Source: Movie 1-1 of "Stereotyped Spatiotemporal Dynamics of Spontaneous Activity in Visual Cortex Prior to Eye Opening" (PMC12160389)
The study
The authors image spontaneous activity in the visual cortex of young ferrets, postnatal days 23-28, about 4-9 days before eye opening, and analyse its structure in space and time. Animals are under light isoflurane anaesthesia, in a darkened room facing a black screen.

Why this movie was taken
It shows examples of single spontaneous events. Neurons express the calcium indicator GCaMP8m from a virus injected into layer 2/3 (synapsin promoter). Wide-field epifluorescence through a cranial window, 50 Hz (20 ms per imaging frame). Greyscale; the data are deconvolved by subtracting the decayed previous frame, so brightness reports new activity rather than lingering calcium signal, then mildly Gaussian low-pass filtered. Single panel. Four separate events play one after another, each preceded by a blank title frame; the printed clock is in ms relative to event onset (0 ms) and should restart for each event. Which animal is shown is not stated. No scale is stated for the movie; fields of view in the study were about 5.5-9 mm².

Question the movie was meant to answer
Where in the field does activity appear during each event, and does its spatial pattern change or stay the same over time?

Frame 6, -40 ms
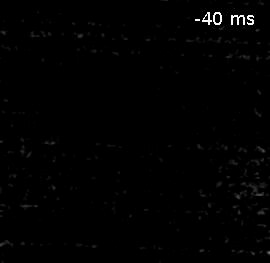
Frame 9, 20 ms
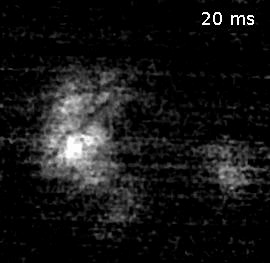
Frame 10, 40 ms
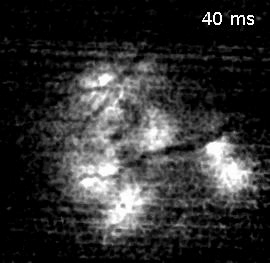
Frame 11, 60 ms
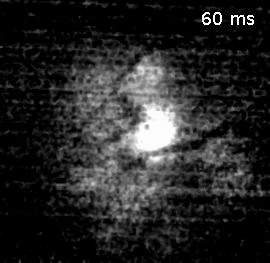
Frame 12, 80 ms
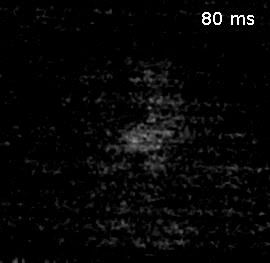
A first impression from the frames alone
The last and strongest domain lies at a similar distance from the main domains active one frame earlier. Seen in frames: at 40 ms the two strong groups along the margins of the first focus, the lower group and the distant domain partly ring the intermediate domain. By eye, all lie a similar distance from it, roughly a quarter to a third of the field width. At 60 ms that enclosed domain alone saturates while the ring falls. Inference: lateral excitation from several sites about one modular spacing away may arrive together and sum, so geometry could predict the next dominant domain. The notes suggest convergence but not this near-equal spacing. It may only reflect a regular modular lattice, and the domain was already active at 40 ms.

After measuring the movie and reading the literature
Ringed domain peaks last; the ring predicts little
In one burst in young ferret visual cortex a patch ringed by active patches became the brightest one frame later, but strong rings around that same site were followed by its dominance in only 1 of 4 frames, so a ring alone does not reliably predict the next peak.

Before eye opening, ferret visual cortex is active in bursts made of separate patches, or modules. The first reader saw that in the first burst the patch dominating at 60 ms lay at a similar distance from the patches strong at 40 ms, and suggested that excitation from such a ring might sum and choose the next patch. The cause cannot be tested in these recordings; only the predictive part can.

The picture is real, in 1 of 4 bursts. The central patch rises from grey level 16 to 176 to 248 over 20-60 ms while its neighbours fall. Four main groups lie 72-86 pixels away, about 0.85-1.0 mm; finer peak finding gives seven peaks at 49-87 pixels, a less even ring. The patch was already bright at 40 ms. It also sits near the centre of the largest gap between peaks, where similar distances are expected: 26% (fine) or 5% (coarse) of comparable points are as equidistant.

As a rule the idea fares badly. Strong patches surround this site, in at least four of six directions, in four frames; dominance follows once. The clearest failure is burst four at 60 ms: five of six directions strong, yet the site goes from 19 to 16.5. Its total ring drive was lower, so a threshold remains possible. That burst also appears in Movie 4-1 (r = 0.9998). In Fig. 4G, cluster 6 of F335 starts at or near the site without a bright ring (judged by eye).

Across 46 transitions in 12 bursts, sharing one field as far as the vessel shows, the present frame predicts the next at r = 0.69. A ring term improves held-out prediction only from 0.711 to 0.713. Pooled partial correlations are flat from 15 to 60 pixels and then fall, with no peak at one spacing.

Several results go the other way. The step that was picked has the strongest ring association of all 46 (0.68), peaking at 75 pixels. A weak positive ring effect remains without it (0.096 +/- 0.023). Burst three's site rose from 27 to 60 after a ring. And peaks often move: only 11 of 46 stay within 25 pixels, so persistence alone is incomplete.

The paper reports a 0.69 mm wavelength and shifting, mostly non-linear, repeating sequences, but no neighbour geometry. The nearest other work I opened supports regular spacing through local excitation and lateral inhibition; in mouse cortex converging waves sum sublinearly. My inference, about 65% likely, is an already rising patch in a quasi-regular lattice. A ring rule remains unproven, with one supporting step.

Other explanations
1. Convergent lateral excitation from about one spacing away (about 15%, for this step or as a threshold effect). For: E1 40->60 ranks first of 46, with its radius profile peaking at 75 px (0.68); E3 rises 27->60 after a 4-sector ring; the ring effect with near surround also controlled, finding step excluded, is 0.096 +/- 0.023 sem over 12 events, 11 of 12 at or above zero. Against: across events there is no peak at one spacing (0.15-0.16 at 15-60 px, 0.11 at 75, 0.05 at 90, -0.02 at 105); dominance follows only 1 of 4 strong rings; ring percentile at the site of greatest gain is 0.57. Event means are not fully independent because all share one field. In Fig. 4G cluster 6 begins at or near this site with little ring (by eye).

2. Short-range spread or a front moving left to right (about 14%). For: activity starts left; 15-60 px terms are positive. Against: the far right domain was already active at 20 ms (108), before the centre (16).

3. Clipping or deconvolution exaggerating dominance (about 5% as the whole story). For: clipping at 255; brightness shows increments. Against: rise and fall are large and spatially distinct.

4. Repeated frames, drift or vessel artefact (about 1%). Vessel shadow stays put; frames differ.

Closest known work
Nearest opened: PMC12160389 (source): same modules, wavelength, sequential recruitment, predictable frames; no neighbour-distance rule. What is left as new is only that untested rule, with 1 supporting step.

PMC11109213 (opened, selected passages): optogenetics in ferret cortex before eye opening shows a characteristic wavelength, consistent with local excitation and lateral inhibition. Same: regular spacing. Differs: the passages read do not test frame-to-frame recruitment of an enclosed domain.

PMC8490437 (opened, selected passages): colliding waves in mouse S1 interact sublinearly. Same: converging activity. Differs: evoked, mouse, voltage dye; the sign argues against supralinear summation there.

PMC12923880 (not opened, abstract only): adult V1 model of modular spontaneous activity and waves.

PMC10945769 (not opened, abstract only): modular spontaneous activity across cortical areas.

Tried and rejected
A broad target mask (threshold 150) merged the upper domain with the target; core redefined at 215. The ring test can detect a strong effect (synthetic partial r 0.70; rings from other events' frames average -0.003), but its power for a weak or threshold effect was not measured. Movie 4-1's 136-minute panel is event 4 again (r=0.9998) and was removed from the kernel counts. The finding step was selected for its look, so its first rank of 46 is not a fair significance test. All pixel tests use clipped, positive-only 8-bit display data. Other Movie 4-1 panels were assumed registered from the shared vessel and the one identical panel. Not run: rotation null for the finding step; field-wide count of ringed sites.

